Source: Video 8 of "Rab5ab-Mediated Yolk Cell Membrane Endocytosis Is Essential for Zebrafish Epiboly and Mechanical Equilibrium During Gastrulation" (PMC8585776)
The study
The authors inject morpholinos into the yolk syncytium at about the 512-1024 cell stage, to lower the GTPase Rab5ab in the yolk cell only ("YMO" = yolk-injected morpholino), and examine membrane uptake, cell movements and mechanics during epiboly, the spreading of the blastoderm over the yolk.

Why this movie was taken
To follow movement of granules inside the yolk. Left panel: Control YMO; right panel: rab5ab YMO (dose not given for this movie). Both labels are in the frames, although the caption mentions only the rab5ab embryo. Grey: two-photon image of the membrane-GFP line Tg(β-actin:m-GFP), at a meridional (middle) plane about 350 µm deep. Red lines: flow trajectories computed from particle image velocimetry (PIV); they are drawn on, not a stain. The six frames run from 00:00 to 03:20 on the printed clock, probably hours:minutes, so about 40 min apart. Scale bar 100 µm. The poles are not labelled.

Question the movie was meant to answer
What pattern do the yolk granule flows follow over time in the control and rab5ab YMO embryos, and do the two differ?

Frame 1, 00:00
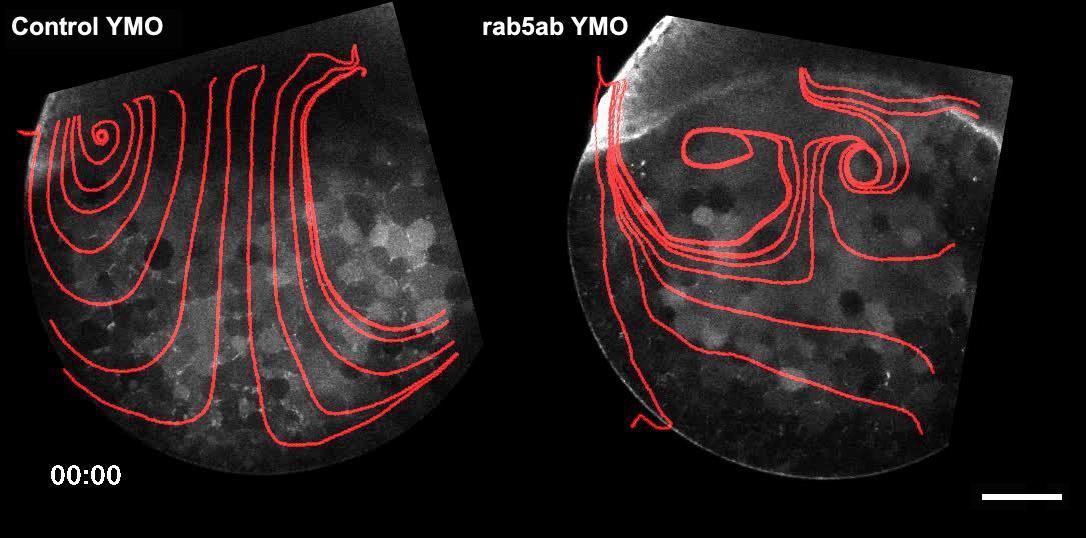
The yolk is one giant cell packed with granules, capped by the blastoderm and bounded by a thin cortical layer; a yolk syncytial layer lies beneath and just ahead of the blastoderm margin. In other work on zebrafish epiboly, actomyosin in this external syncytium pulls the margin vegetally, cortical actomyosin ahead of it flows animalward toward the margin, and macropinocytosis removes yolk membrane there (PMC12912265). Rab5 GTPases drive early endosome traffic, so lowering Rab5ab only in the yolk tests whether this membrane removal affects the forces that stir the granules. The granules probably move passively, dragged along the flank by the advancing blastoderm and syncytium.

Epiboly appears to be at an early-to-middle stage, with the animal pole probably uppermost. The membrane-GFP-rich blastoderm edge already lies near the equator in the control, but roughly 50 µm farther from the vegetal pole in the rab5ab embryo, so the two may not be stage-matched. The control yolk is already organised: paths circle a vortex beside the blastoderm, turn deep in the vegetal yolk and join a central axial stream, with a roughly mirrored bend but no closed loop on the far side. The rab5ab yolk also circulates, but its closed loops are confined near the blastoderm and unequal, while deeper paths cross the vegetal yolk obliquely. The lines carry no arrows or speeds, so they alone leave direction and strength open, and one embryo each cannot establish a Rab5ab effect.

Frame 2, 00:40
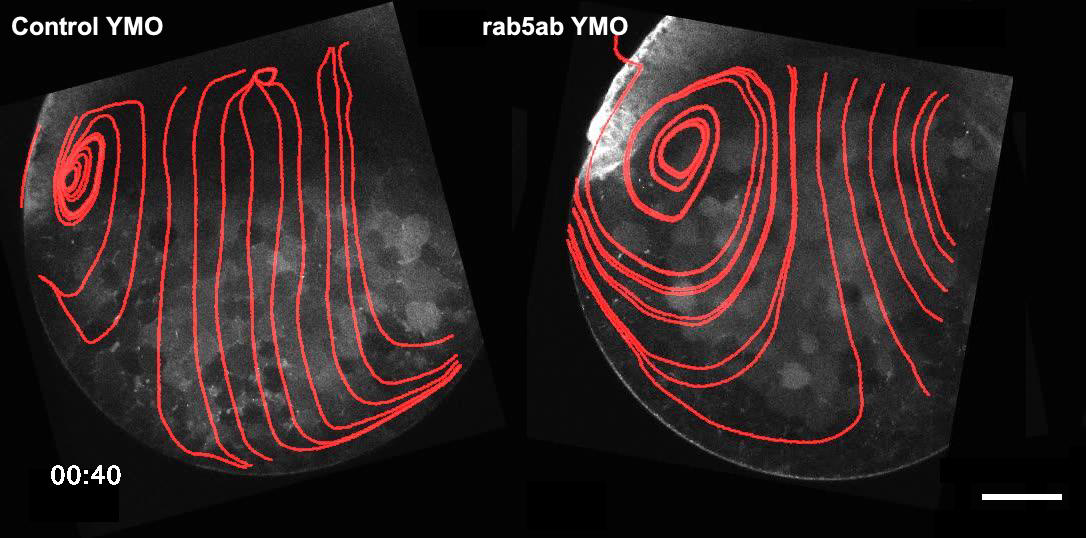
The rab5ab yolk has now organised its flow into a large toroid-like circulation, much closer to the control pattern. The two small, unequal loops and oblique deep paths are gone. One nested vortex sits just inside the blastoderm margin, its outer paths follow the flank and turn in the vegetal yolk, and near-axial paths run beside it, with curved paths on the opposite side. The granules give the direction that the lines lack: deep axial granules have moved animalward since 00:00, roughly 8 µm here and 17 µm in the control, while the yolk surface stays in place. The rab5ab blastoderm edge has advanced roughly 20-30 µm vegetally, so drag from the moving margin, balanced by animalward return through the nearly incompressible interior, is a likely driver.

The control keeps its axial stream, while its flank vortex becomes compact and elongated and shifts about 55 µm vegetally, closely matching its margin, which advances about 50 µm. Lowered Rab5ab therefore does not abolish circulation here, although the return stream looks slower. Its late ordering could reflect delayed traction, a stage mismatch or noisy PIV in slow flow. The mirrored control domains remain partly inferred, because the field crops the far flank.

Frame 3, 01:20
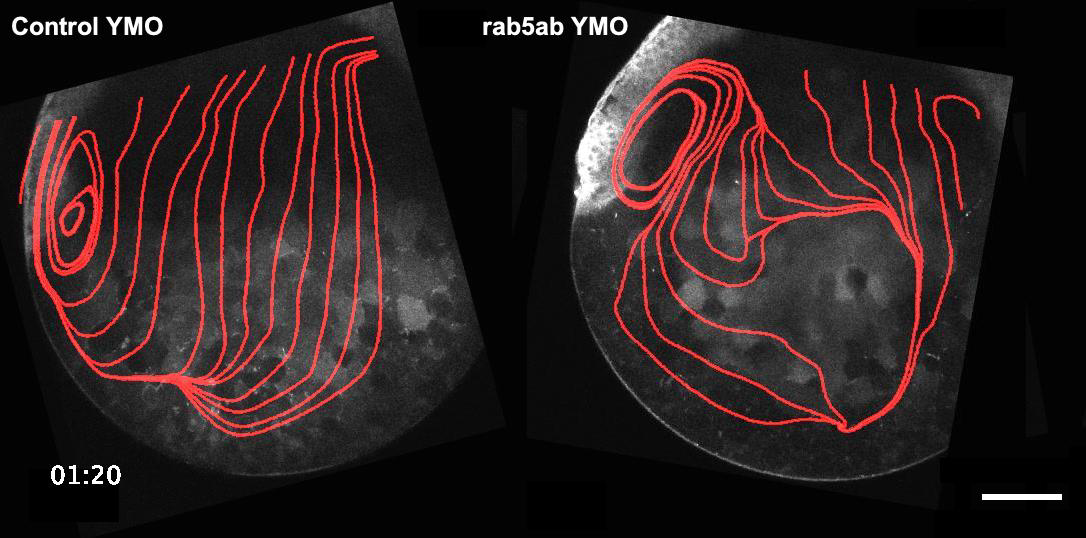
The rab5ab yolk loses the broad traced circulation it had at 00:40, even though its blastoderm keeps spreading. The margin advances roughly 40-50 µm and its membrane-GFP-rich edge looks thicker, but the vortex does not follow it vegetally. It shrinks to a narrow, tilted loop beneath the blastoderm, while deeper paths kink, cross the mid-yolk and merge toward the far side or the vegetal region. The deep granules nevertheless rose about 12-15 µm animalward over the interval, with a smaller sideways drift, so the return stream persists where the traced pattern breaks up. Because yolk is nearly incompressible, the merging paths suggest out-of-plane flow or noisy PIV in slow yolk; drag transmitted unevenly from the margin is also possible.

The control vortex shifts about 50 µm vegetally along the flank, keeping pace with its margin, which advances about 45 µm. Some flank granules ahead of the margin move about 10-15 µm vegetally while axial ones rise about 17 µm, the two limbs of one circulation. Its paths merge too, so merging alone is not specific to Rab5ab loss. My earlier idea of simply delayed ordering in the rab5ab yolk is weakened: the traced order did not last.

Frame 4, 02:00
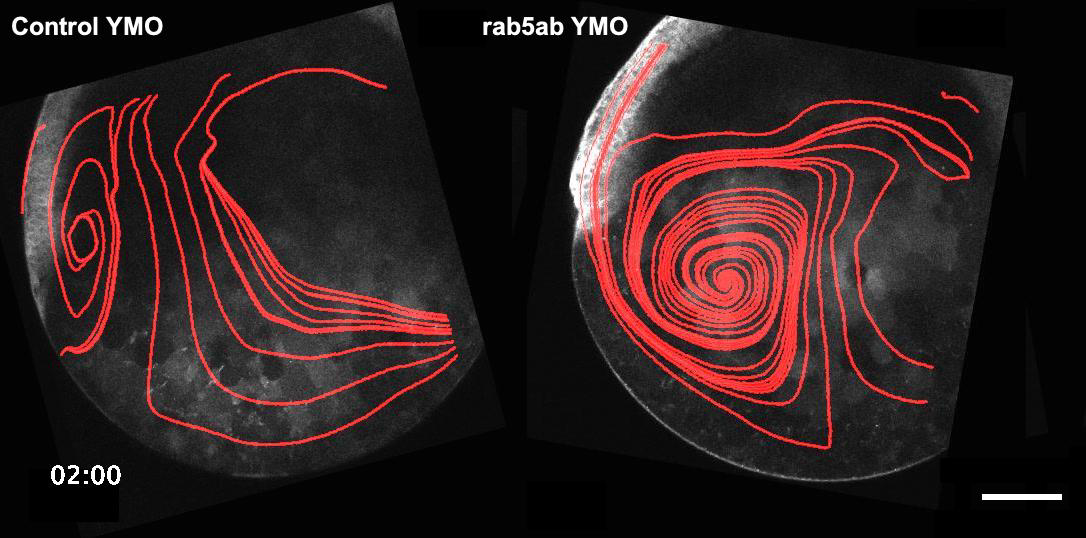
The rab5ab yolk regains a large circulation, so the order lost at 01:20 is better described as intermittent. One broad vortex replaces the narrow tilted loop, centred roughly 200 µm deeper and more vegetal, beyond the blastoderm margin. Its outer paths follow the flank beneath the blastoderm and cortex, then turn in the vegetal yolk. The margin advances only about 30 µm, so its position alone cannot explain this jump. In other work, cortical actomyosin ahead of the margin flows animalward (PMC12912265), so it would oppose vegetal drag along this flank; how far drag from the margin reaches may matter more. Deep granules still rise, by about 10 µm. The spiral centre implies yolk entering or leaving this plane, or accumulated PIV error, and its dense lines do not mean faster flow.

The control blastoderm is now clearer along the flank. Its leading edge advances about 75 µm, but the compact vortex inside it shifts only about 30 µm and falls behind. Its central paths now bend toward the opposite flank, but mostly through yolk dimmed as the blastoderm covers it, where PIV has little texture to follow; in the still-visible vegetal yolk, granules continue animalward by about 10 µm. The clearer difference is a stable flank vortex versus one that relocates, though with one embryo each.

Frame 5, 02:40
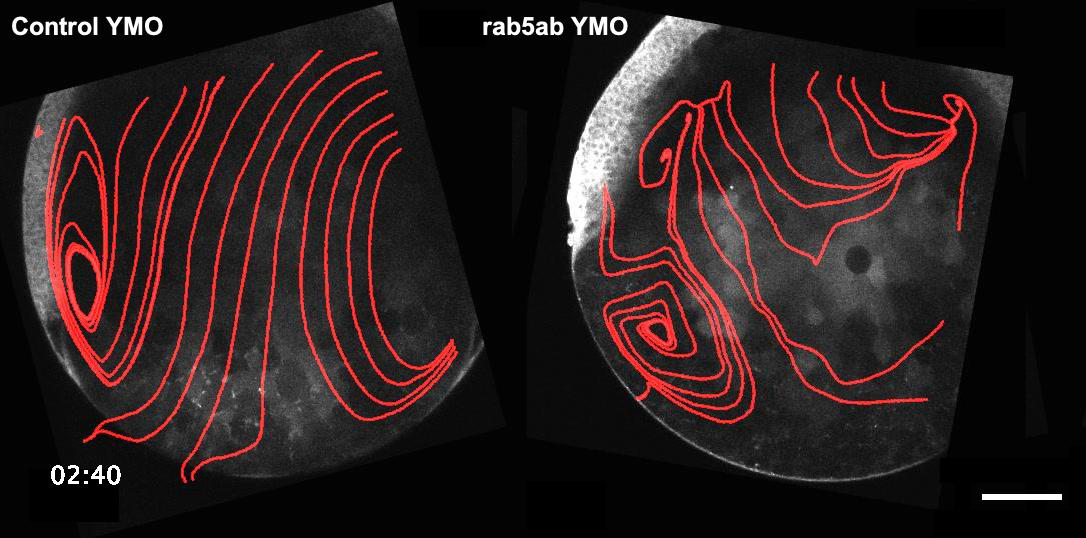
The control yolk's traced circulation becomes orderly again, so the irregularity at 02:00 was brief or a failure of tracing. Its flank vortex moves about 50 µm vegetally but stays beside the blastoderm, whose leading edge advances further, about 95 µm. Smooth, near-parallel paths cross the interior and bend toward the far flank on the opposite side, as a mirrored domain would, although the field still crops it. Few granules remain visible except near the vegetal pole, so much of this smoothness rests on faint texture; the vegetal granules that can be followed still rise roughly 10-15 µm. This fits sustained drag from the margin, matched by return flow through the interior.

The rab5ab yolk breaks up its broad traced circulation again. The vortex contracts and its centre shifts roughly 100 µm flankward and vegetally, beneath bare yolk cortex ahead of the margin, while the margin advances only about 20 µm. A small curl lies under the blastoderm, and kinked deeper paths converge toward the far side. Deep granules still rise about 8 µm, slower than the control's roughly 17 µm per interval when its margin was at a similar latitude. Whether the remaining vortex is turned by the distant margin or by cortical flow is unresolved, since its sense of rotation is not drawn; slow or out-of-plane flow could also fragment the PIV paths.

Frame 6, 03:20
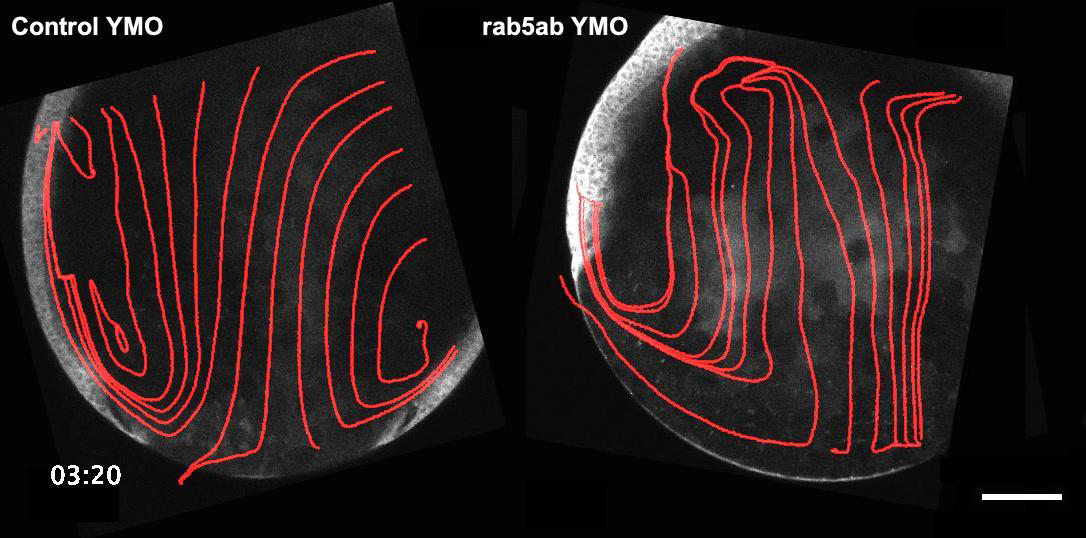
The control blastoderm closes toward the vegetal pole while the traced yolk circulation stays two-sided. Blastoderm now lines both vegetal flanks, leaving a gap of roughly 300 µm, and nested paths beside the far blastoderm support the mirrored domain I had only inferred. The near-flank vortex shifts about 80 µm vegetally and inward, consistent with moving margins dragging yolk, with return flow through the centre. The covered yolk has dimmed until almost no granule can be followed, so these smooth paths have weaker support than the early ones.

The rab5ab yolk reorganises again: the compact vortex beneath bare cortex opens into U-shaped paths joining the flank to long, near-axial deep ones, without a mirrored pair in view. Its margin advances only about 30 µm and remains far behind the control's. One dark yolk inclusion, recognisable with its bright neighbour since 00:00, rises another 10 µm or so, making about 65 µm animalward in all. It moved the same way in every interval, including those with kinked or crossing paths, so the deep return stream persisted although its traced pattern did not. Lowered Rab5ab may make surface traction weaker or uneven without abolishing circulation, but stage mismatch, PIV noise and single embryos leave this unproven.

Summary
The yolk cell behaves like a stirred fluid inside a moving shell. As the blastoderm spreads vegetally, its margin probably drags the nearby yolk, and because yolk is nearly incompressible, it must return through the interior. The granules show this return directly: deep axial granules move animalward in both embryos in every interval in which they can be followed, and some control flank granules move vegetally.

In the control, a flank vortex and long axial paths are present from 00:00. The vortex moves vegetally beside the blastoderm, somewhat behind its leading edge. The paths lose regularity at 02:00, mostly in dim yolk, and look orderly again at 02:40. By 03:20 blastoderm lines both vegetal flanks, leaving a gap of roughly 300 µm; the visible margin has advanced roughly 380 µm.

The rab5ab yolk starts with small, unequal loops, forms a broad circulation at 00:40, loses it at 01:20 and regains it deeper at 02:00. It fragments at 02:40 and opens into U-shaped and axial paths at 03:20. Its margin starts roughly 50 µm behind the control's, advances only about 150 µm and ends far short. A dark inclusion nevertheless rises about 65 µm animalward over the movie without reversing between frames. Lowered Rab5ab therefore accompanies an unsteady traced pattern, a slower return stream and a lagging margin, not arrested flow.

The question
The movie answers partly. Control flow follows a toroid-like pattern: vegetalward along the flank, turning in the vegetal yolk and returning animalward near the axis, with roughly mirrored sides. The granules support this best from 00:00 to 01:20; at 02:40 and 03:20 the paths look smooth, but most of the covered yolk has dimmed and few granules can be checked. The rab5ab flow differs mainly in the stability and symmetry of its traced paths: compare its unequal loops at 00:00, its large single spiral at 02:00 and its fragmented paths at 02:40. The difference is not absolute, since rab5ab flow resembles control at 00:40 and control paths distort at 02:00.

The lines carry no arrows or speeds, but granule displacement gives rough ones. Axial yolk rises about 17 µm per 40 min in the control up to 01:20, then roughly 10-15 µm while it can be followed, against about 5-15 µm in the rab5ab yolk. Cropped flanks, the initial stage mismatch, PIV noise and one embryo each prevent attributing the difference to Rab5ab.

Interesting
1. The rab5ab vortex sits ahead of the margin, toward bare cortex, at 02:00 and 02:40, whereas the control vortex stays beside blastoderm. I am moderately sure of the position, but not of the cause. In other work cortical actomyosin ahead of the margin flows animalward (PMC12912265), so a vortex driven by the cortex should have an animalward surface limb, and one driven by the margin a vegetalward limb. Frequent frames with labelled cortical actomyosin and granule PIV, then laser cuts in the cortex, would tell them apart.

2. The rab5ab blastoderm edge stays thick, roughly 40-55 µm against about 30 µm in the control, while its margin lags. Cells may pile up because yolk membrane ahead is removed too slowly. The lag is clear, but a blastoderm at an earlier stage is expected to be thicker, and section angle also matters. Stage-matched cell counts, tension measurements and rescue with morpholino-resistant rab5ab RNA would help.

3. Bright puncta and short strands lie between granules in the control vegetal yolk, most densely up to 01:20, and are sparser in the rab5ab yolk. They fade with the granules as the control blastoderm covers the yolk, so imaging depth affects them. They might be internalised membrane or cytoplasm between granules; my confidence is low, because autofluorescence could also explain them. Surface dye uptake, endosome markers and uninjected, GFP-negative embryos would distinguish these.

